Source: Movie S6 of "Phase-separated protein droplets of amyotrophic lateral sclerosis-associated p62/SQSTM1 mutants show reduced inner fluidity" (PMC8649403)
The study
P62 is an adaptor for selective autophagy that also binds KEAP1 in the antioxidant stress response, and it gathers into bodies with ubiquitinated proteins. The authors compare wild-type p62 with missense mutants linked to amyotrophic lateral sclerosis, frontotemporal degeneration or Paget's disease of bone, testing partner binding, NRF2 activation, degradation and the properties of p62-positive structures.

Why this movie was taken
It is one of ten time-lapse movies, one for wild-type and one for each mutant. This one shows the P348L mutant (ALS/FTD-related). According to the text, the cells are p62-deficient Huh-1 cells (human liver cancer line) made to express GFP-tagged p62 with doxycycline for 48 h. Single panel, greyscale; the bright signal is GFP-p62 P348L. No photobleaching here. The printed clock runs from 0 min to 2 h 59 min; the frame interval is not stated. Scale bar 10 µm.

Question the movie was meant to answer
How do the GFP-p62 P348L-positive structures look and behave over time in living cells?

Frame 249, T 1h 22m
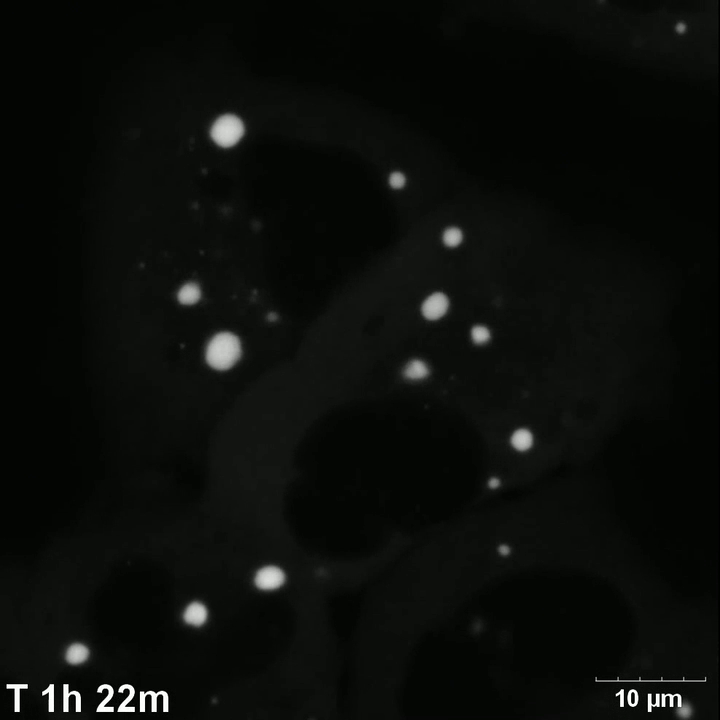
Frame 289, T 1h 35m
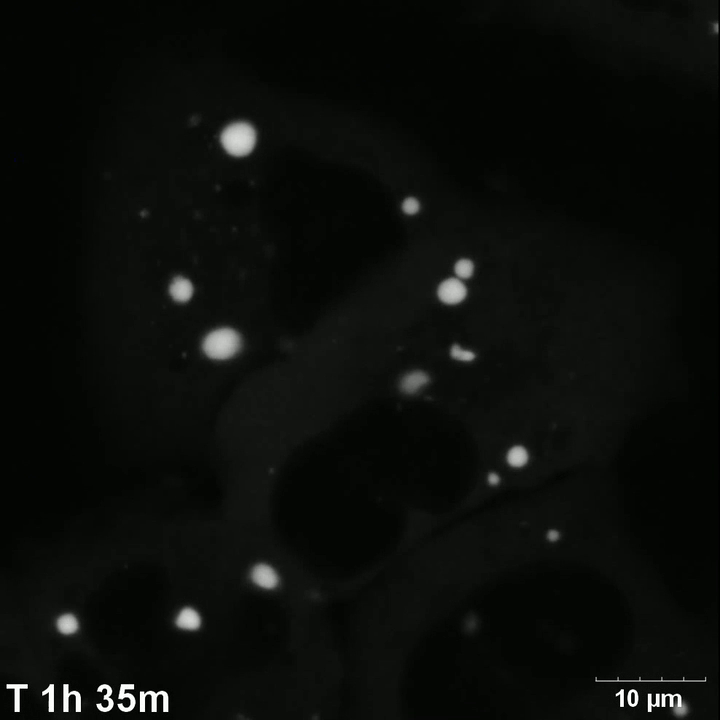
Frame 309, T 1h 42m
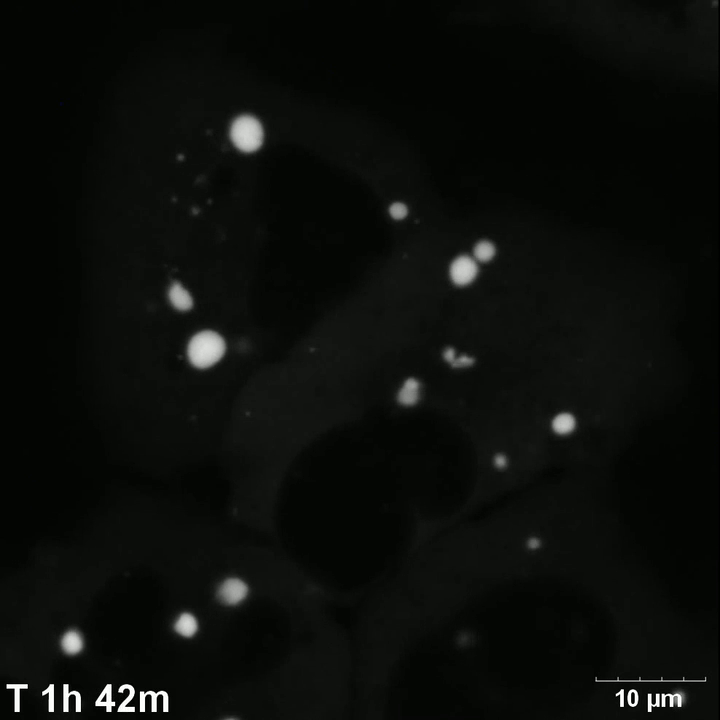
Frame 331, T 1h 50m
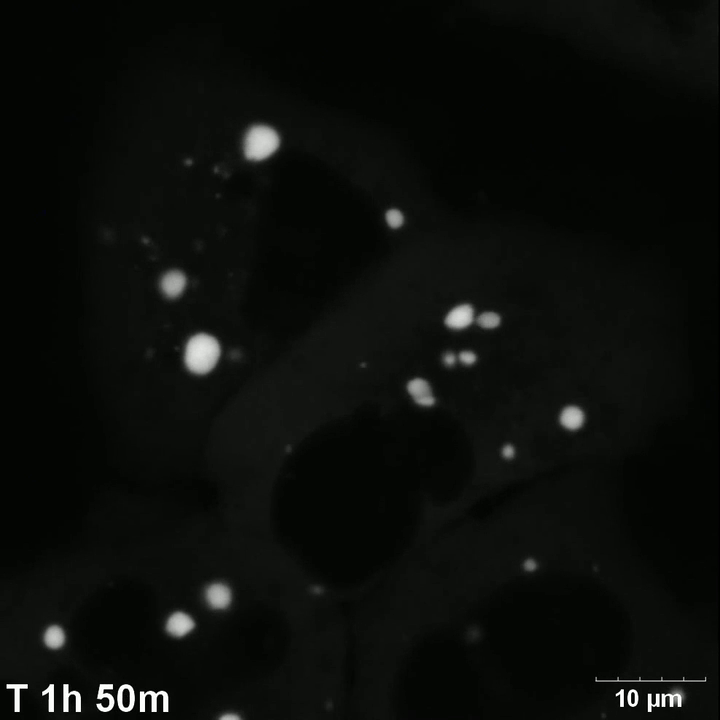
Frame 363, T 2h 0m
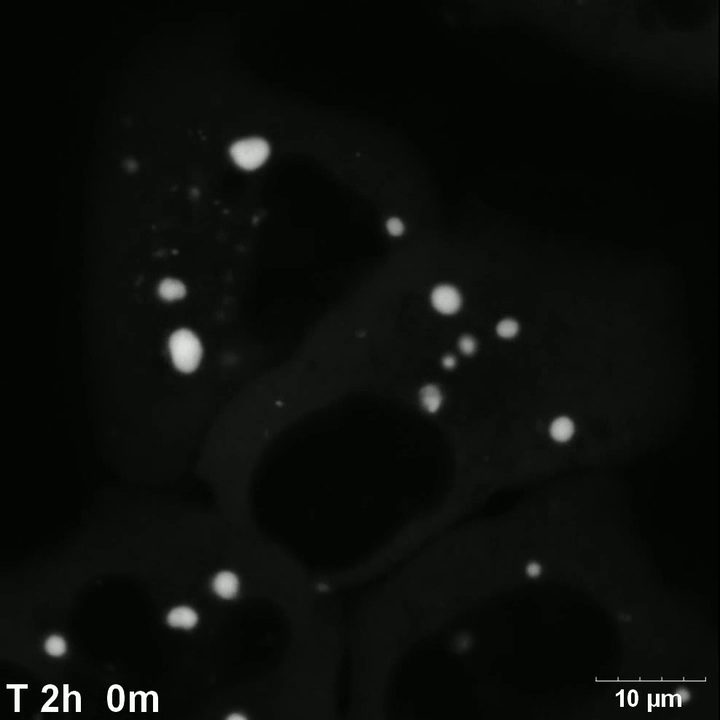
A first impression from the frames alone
A constriction appears to travel across the nucleus, as if the nucleus were passing through a band, and then disappears. Seen: the edge of the p62-dark nucleus is indented at its lower-left side from about 1h 11m. By 1h 26m this sets off a small lobe from a large one. By 1h 31m-1h 42m the lobe proportions have reversed: the lower-left lobe is the main mass and the opposite lobe is shrinking. At 1h 50m only a narrow crescent remains beyond the notch, and by about 1h 57m the outline is a smooth oval. The notes describe one notch opening while another deepens. Read in sequence, the frames look like a single crease sweeping roughly 10 µm (rough estimate) across the nucleus in about 40 min. Inference: the nucleus may be moving past a fixed cytoskeletal band, a contractile or microtubule ring may be moving along it, or one lobe may be sliding over another in depth. The background does not predict any of these.

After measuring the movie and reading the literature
A crease sweeps across a cell's nucleus
In one living liver-cancer cell, seen in a single optical plane, a crease that pinches the nucleus into two lobes shifts about 9 micrometres from one end towards the other in 40 minutes while the nucleus stays roughly in place, and the outline is then nearly smooth again.

What could not be tested comes first: the movie is one optical plane with only GFP-p62, so neither the third dimension nor any cytoskeletal cause can be checked, and the event is one nucleus in one movie.

The nucleus of the central cell is a dark hole in faint cytoplasmic GFP-p62, and its outline can be followed. At about 1 h 3 min it is a nearly smooth oval except for a shallow dent on its lower edge, present since about 44-48 min. A second notch then opens at the lower-left tip. Together they pinch the nucleus into two lobes, and the line joining them moves to the upper right. Over about 40 minutes the left notch travels 13 µm, the lower one 6 µm, and the middle of the line about 9 µm, with a waist of mostly 7-9 µm. The lower-left lobe grows from 9 to 148 µm2 as the other falls from 171 to 41, with section area nearly constant. By about 1 h 57 min the outline is almost smooth. The first reader's sequence is real, except that one notch existed beforehand, moves unevenly and leaves a residue.

Is the nucleus passing a fixed band? Probably not. Its centre stays within about 3 µm, and a faint punctum within the outline drifts about 2 µm while the crease passes it (-3.3 to +3.3 µm). The notches travel in opposite senses around the rim, which excludes simple in-plane rotation.

A fold moving along a soft, stationary nucleus fits best (about 45%). Roll or tilt of a folded nucleus is close behind (about 38%): the shrinking lobe turns greyer, neighbouring nuclei lose area, and the punctum dims at the ends of its track and lies near the nuclear centre. It also sits at a notch tip for some frames, so it may not be intranuclear.

Five other movies were opened; three could be scored. None of the three shows a full sweep by eye. Changing notches and lobes appear in wild type, D336N and S349T; in D336N a notch stays beside puncta for over an hour. Nothing ties the event to P348L.

The source passages, Figures 6 and 7 and supplement text do not mention nuclear shape. The nearest paper opened reports reversible nuclear wrinkles in live epithelial cells (PMC13650492); vimentin at nuclear concavities (PMC11647624) and escape from keratin cages (PMC13558057) are also known. Only the end-to-end travel is left as possibly new, after seven limited searches. Z-stacks with lamin plus vimentin, keratin, actin or tubulin would decide.

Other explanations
1. Roll or tilt of a folded nucleus, or z-drift through an oblique fold, ~38%. For: single plane, greyer shrinking lobe, neighbouring nuclei lose area, punctum dims at both ends of its track. Against: outline nearly notch-free before and after, constant section area, punctum visible for ~48 min; but it lies near the centroid, so a roll about it is not excluded.
2. Two separate notches, one fading as the other deepens, ~10%. For: B predates A, outlasts it as a shallow dent, and travels less than half as far. Against: both migrate over the same 40 min.
3. Nucleus moving past a stationary band, ~5%. Against: centroid and punctum stay while both notches move in the image frame.
4. In-plane rotation of a notched nucleus, ~2%. Against: A goes clockwise and B counter-clockwise; the line between two puncta turns only ~14 degrees (frames 200-291; second punctum weak and jumps ~10 px near frame 251, so its identity is not certain).
5. Splice, registration or compression artefact, <1%. A check gives lateral drift <=1 px in a neighbouring region.

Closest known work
Nearest, PMC13650492 (opened, selected passages): nuclear wrinkles in epithelial cells are dynamic and reversible at low density, tied to compression by neighbours. Same: transient inward folds in live interphase cells. Left as new: one crease sweeping end to end with lobe exchange, n = 1; the passages read do not describe it, but the whole paper and its movies were not checked.
PMC11647624 (opened, selected passages): vimentin filaments gather at concavities of lobulated MDA-MB-231 nuclei; similar shape and a candidate agent. Differs: no travelling notch in the passages read.
PMC13558057 (opened, selected passages): nucleus squeezed out of its keratin cage under stretch. Differs: stretched epithelium, exit along z.
PMC11338266 (abstract only): nuclei passing through external channels; constriction imposed from outside.
PMC4377574 (abstract only): invadopodia indent nuclei locally.

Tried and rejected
Fixed band with moving nucleus: rejected by centroid and punctum. In-plane rotation: rejected by opposite travel of A and B. Punctum as hot pixel: rejected, it drifts. Simple z-drift: not rejected. A bright-body fiducial was attempted but segmentation was unstable and is not used. Convex-hull depth under-reports narrow notches, so contour curvature was used for tracking. Blocky texture inside the nucleus is compression and was not used as a marker. The tracker was not run on the other movies.

